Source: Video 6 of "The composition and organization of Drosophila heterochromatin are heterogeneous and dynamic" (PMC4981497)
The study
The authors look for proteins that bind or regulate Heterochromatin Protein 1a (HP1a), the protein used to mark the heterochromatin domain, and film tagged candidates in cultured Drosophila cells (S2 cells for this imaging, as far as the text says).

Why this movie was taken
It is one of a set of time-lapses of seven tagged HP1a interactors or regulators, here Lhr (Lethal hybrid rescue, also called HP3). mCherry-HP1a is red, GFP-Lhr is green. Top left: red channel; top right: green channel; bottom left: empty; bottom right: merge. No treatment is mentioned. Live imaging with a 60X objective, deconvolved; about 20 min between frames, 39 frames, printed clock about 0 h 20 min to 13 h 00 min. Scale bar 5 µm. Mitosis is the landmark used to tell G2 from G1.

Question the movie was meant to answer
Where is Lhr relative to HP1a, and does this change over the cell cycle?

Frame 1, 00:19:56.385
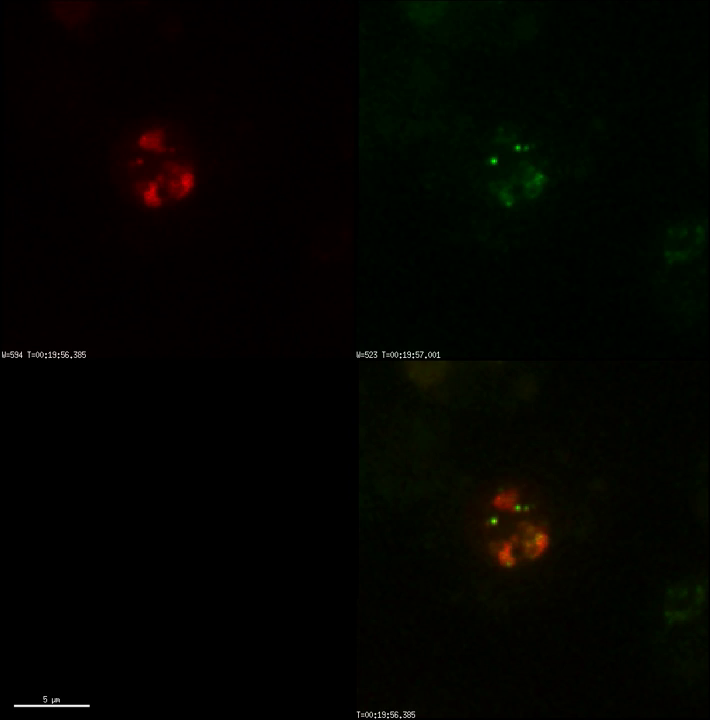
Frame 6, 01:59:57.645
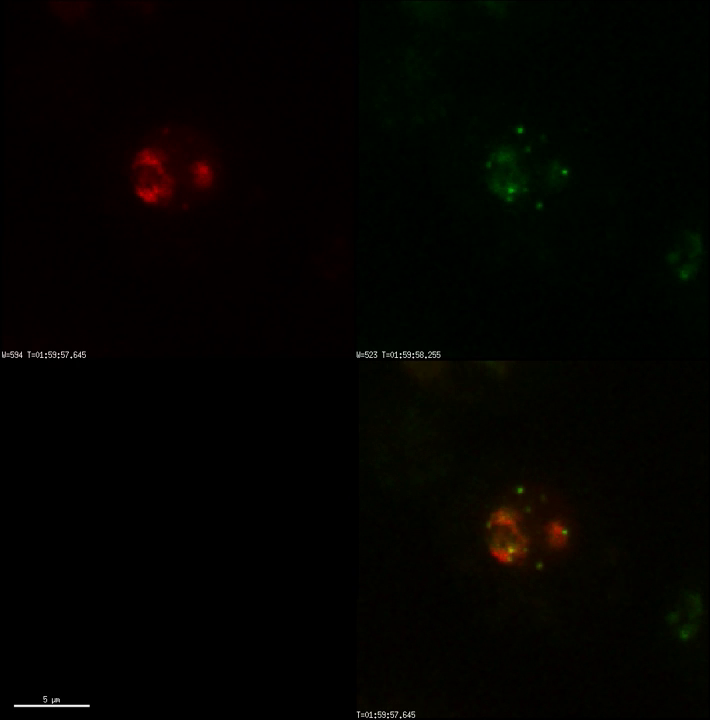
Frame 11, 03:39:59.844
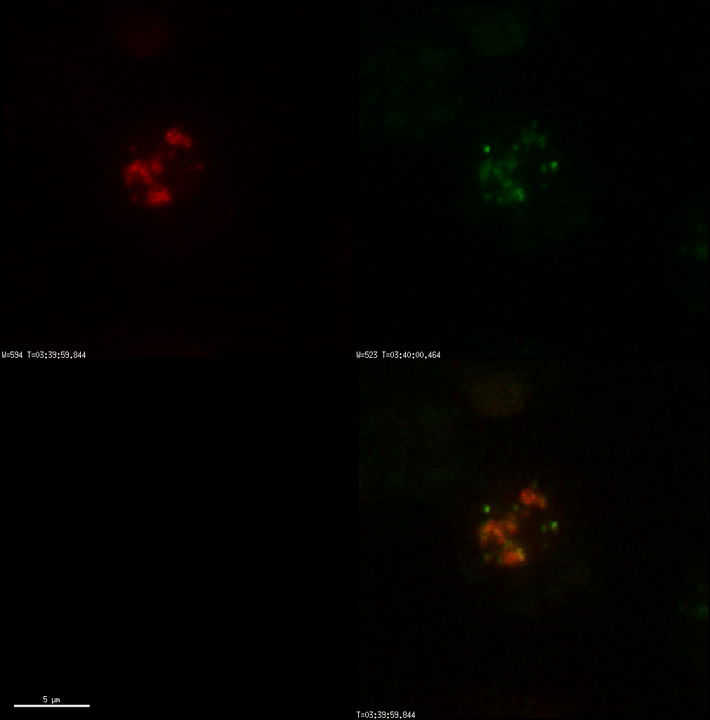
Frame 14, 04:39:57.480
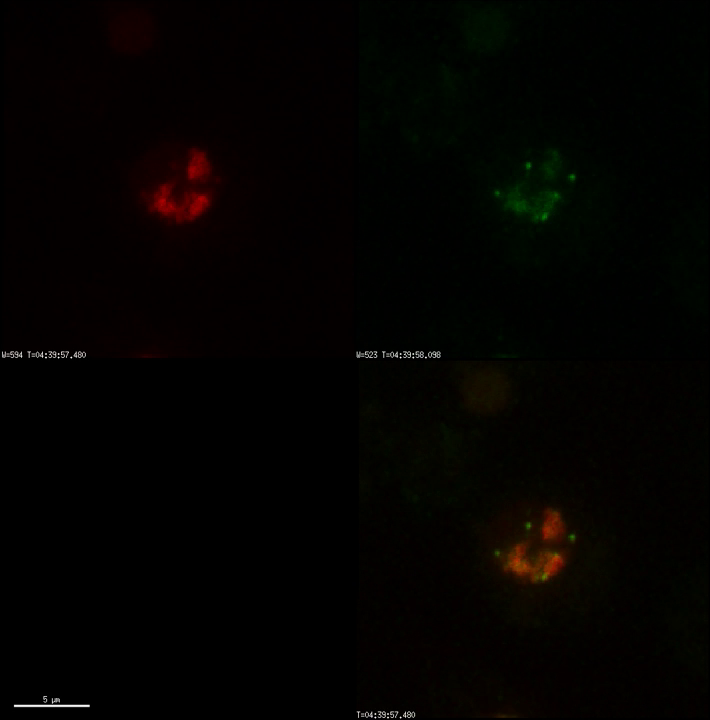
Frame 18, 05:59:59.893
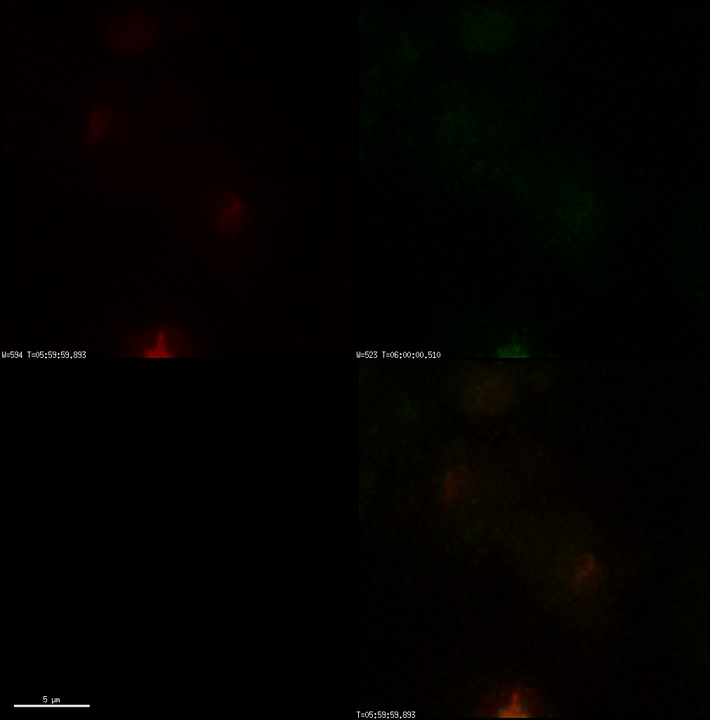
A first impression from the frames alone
One HP1a domain stays Lhr-poor for hours, then the difference disappears just before mitosis. Seen: the compact domain is HP1a-bright but clearly Lhr-poor at 0:20-3:20. It is patchily Lhr-positive by 3:40, with about half to two-thirds of the large mass's Lhr per HP1a by the earlier notes. By 5:00-5:20 Lhr looks even across the gathered mass. The contrast survives several changes of nuclear orientation. Known: HP1a exchanges within seconds to minutes in other work. Inference: a chromosome- or repeat-specific partner may limit Lhr, and this limit may be lifted late in G2. Tracking of the compact domain through the merging is only probable.

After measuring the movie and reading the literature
One heterochromatin block holds less Lhr for hours
In the one fly cell filmed before division, a compact lump of HP1a-marked silent DNA carried only about half to three-quarters as much of the partner protein Lhr per HP1a as the rest for over four and a half hours; whether it really gains Lhr just before division cannot be told from this movie.

What cannot be tested comes first. There is one Lhr movie, one pre-division nucleus, no satellite or DNA label and no z stack. The cause of the contrast, the identity of the block and a timed release are therefore untested.

HP1a marks the silent, repeat-rich part of the fly genome, and Lhr is one of its partners. If Lhr followed HP1a alone, every HP1a block should carry the same Lhr per HP1a. In this nucleus one does not: a compact domain with similar HP1a brightness has 0.52-0.77 of the larger mass's Lhr per HP1a in 15 of 15 frames, 0:20 to 5:00. The deficit survives masking of bright foci, HP1a matching, local background and correction of a 1-2 px channel offset. Compared with random patches of the larger mass it is in the lowest 1% in 14 of 15 frames, and in all 15 after offset correction. Against uniqueness, the smallest-scale minima of frames 6 and 14 lie in the larger mass.

The reader's timing is only partly right. The ratio softens at 3:20-3:40, returns to 0.60 at 4:00, and is still 0.77 at 5:00. There is an upward drift (Spearman 0.65), but in the 12 well-separated frames it weakens to p=0.036, or 0.075 with offset correction, and frames of one cell are not independent. Only frame 16 looks even, and there the domain cannot be followed. Computed overlap reaches that evenness, usually in a minority of placements. Packing is my preferred cause (inference); late Lhr gain stays possible.

The source paper calls Lhr broad and centromeric and draws it alike in G1 and G2. One figure shows this cell at 5h20, without the contrast. Another prints what matches by eye frame 15 as its 'focal' Lhr example, with the redder block visible and unremarked.

The nearest precedent is strong. In embryos Lhr does not overlap the 359-bp block of the X or AATAT, while it partly overlaps dodeca. The compact domain may be such a block (inference); Lhr clustered round centromeres in the larger mass may add to the contrast. Three later nuclei show no fixed Lhr-poor block.

What remains new is small: in one living cultured cell, an Lhr-poor HP1a domain lasts at least 4 h 40 min. The decisive test is 3D filming of many cells with a 359-bp or AATAT label at short intervals in the last hour before mitosis.

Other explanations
1) Real loading of Lhr on the block late in G2 (about 25%). For: drift, absolute compact ratio rises 0.18-0.20 to 0.29, frame 16 most even. Against: back to 0.60 at 4:00; drift weak once separated frames and channel offset are used (p=0.075); not tracked into frame 16; 1 cell.
2) Depth, focus, deconvolution or channel offset (about 7%). For: no z data; 1-2 px offset. Against: 15 frames, rotation, offset correction does not change it, sharp foci alongside.
3) More mCherry-HP1a per DNA rather than less Lhr (about 10%). For: no DNA stain. Against: HP1a brightness is similar and green itself is lower (about 20 against 31).
4) Lhr excess in the main mass from clustered centromeres (about 25%, overlaps the best reading). For: Lhr partly overlaps CID; HMR/LHR foci cluster at centromeres. Against: excess is diffuse and stays with foci masked.
5) A different block is followed after frame 12 (about 20%): positions agree by eye only.

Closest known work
Nearest: PMC3310770 (opened, passages): LHR-HA in D. melanogaster embryos forms foci within HP1 heterochromatin, does not overlap the X 359-bp block (4-5 Mb) or AATAT, partly overlaps dodeca. Same: large HP1a heterochromatin blocks without much Lhr. Left as new: a live cultured cell and persistence over 4 h 40 min in 1 nucleus; no block identity.
PMC3961192 (opened, passages): Lhr in a subdomain of pericentric heterochromatin; Hmr avoids 359-bp and overlaps dodeca.
PMC3060119 (opened, passages): polytene LHR similar to but not completely overlapping HP1.
PMC8412352, PMC5312933 (opened, passages): HMR/LHR foci around centromeres in cultured cells; HMR borders HP1a domains.
PMC4981497 (source). No passage read reports a timed change before mitosis.

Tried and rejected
Watershed masks failed at frame 13, so hand-placed boxes were used; frame 1's box catches only part of the domain. Rejected as causes of the deficit: lower HP1a, bright foci, background choice, merge versus single panel, channel offset. Main-mass minima as low as the compact domain in frames 6 and 14 count against a unique Lhr-poor region at small scale. Daughters and third cell (3 nuclei): minima of 0.54-0.85 of the whole (one edge-cut nucleus 1.0) come and go, no fixed separate Lhr-poor block; nuclei are smaller, so weak, but it does not support a block kept through G1. Sister movies HP2, Odj, XNP, FK506-bp1 inspected by eye only; they cannot test Lhr.

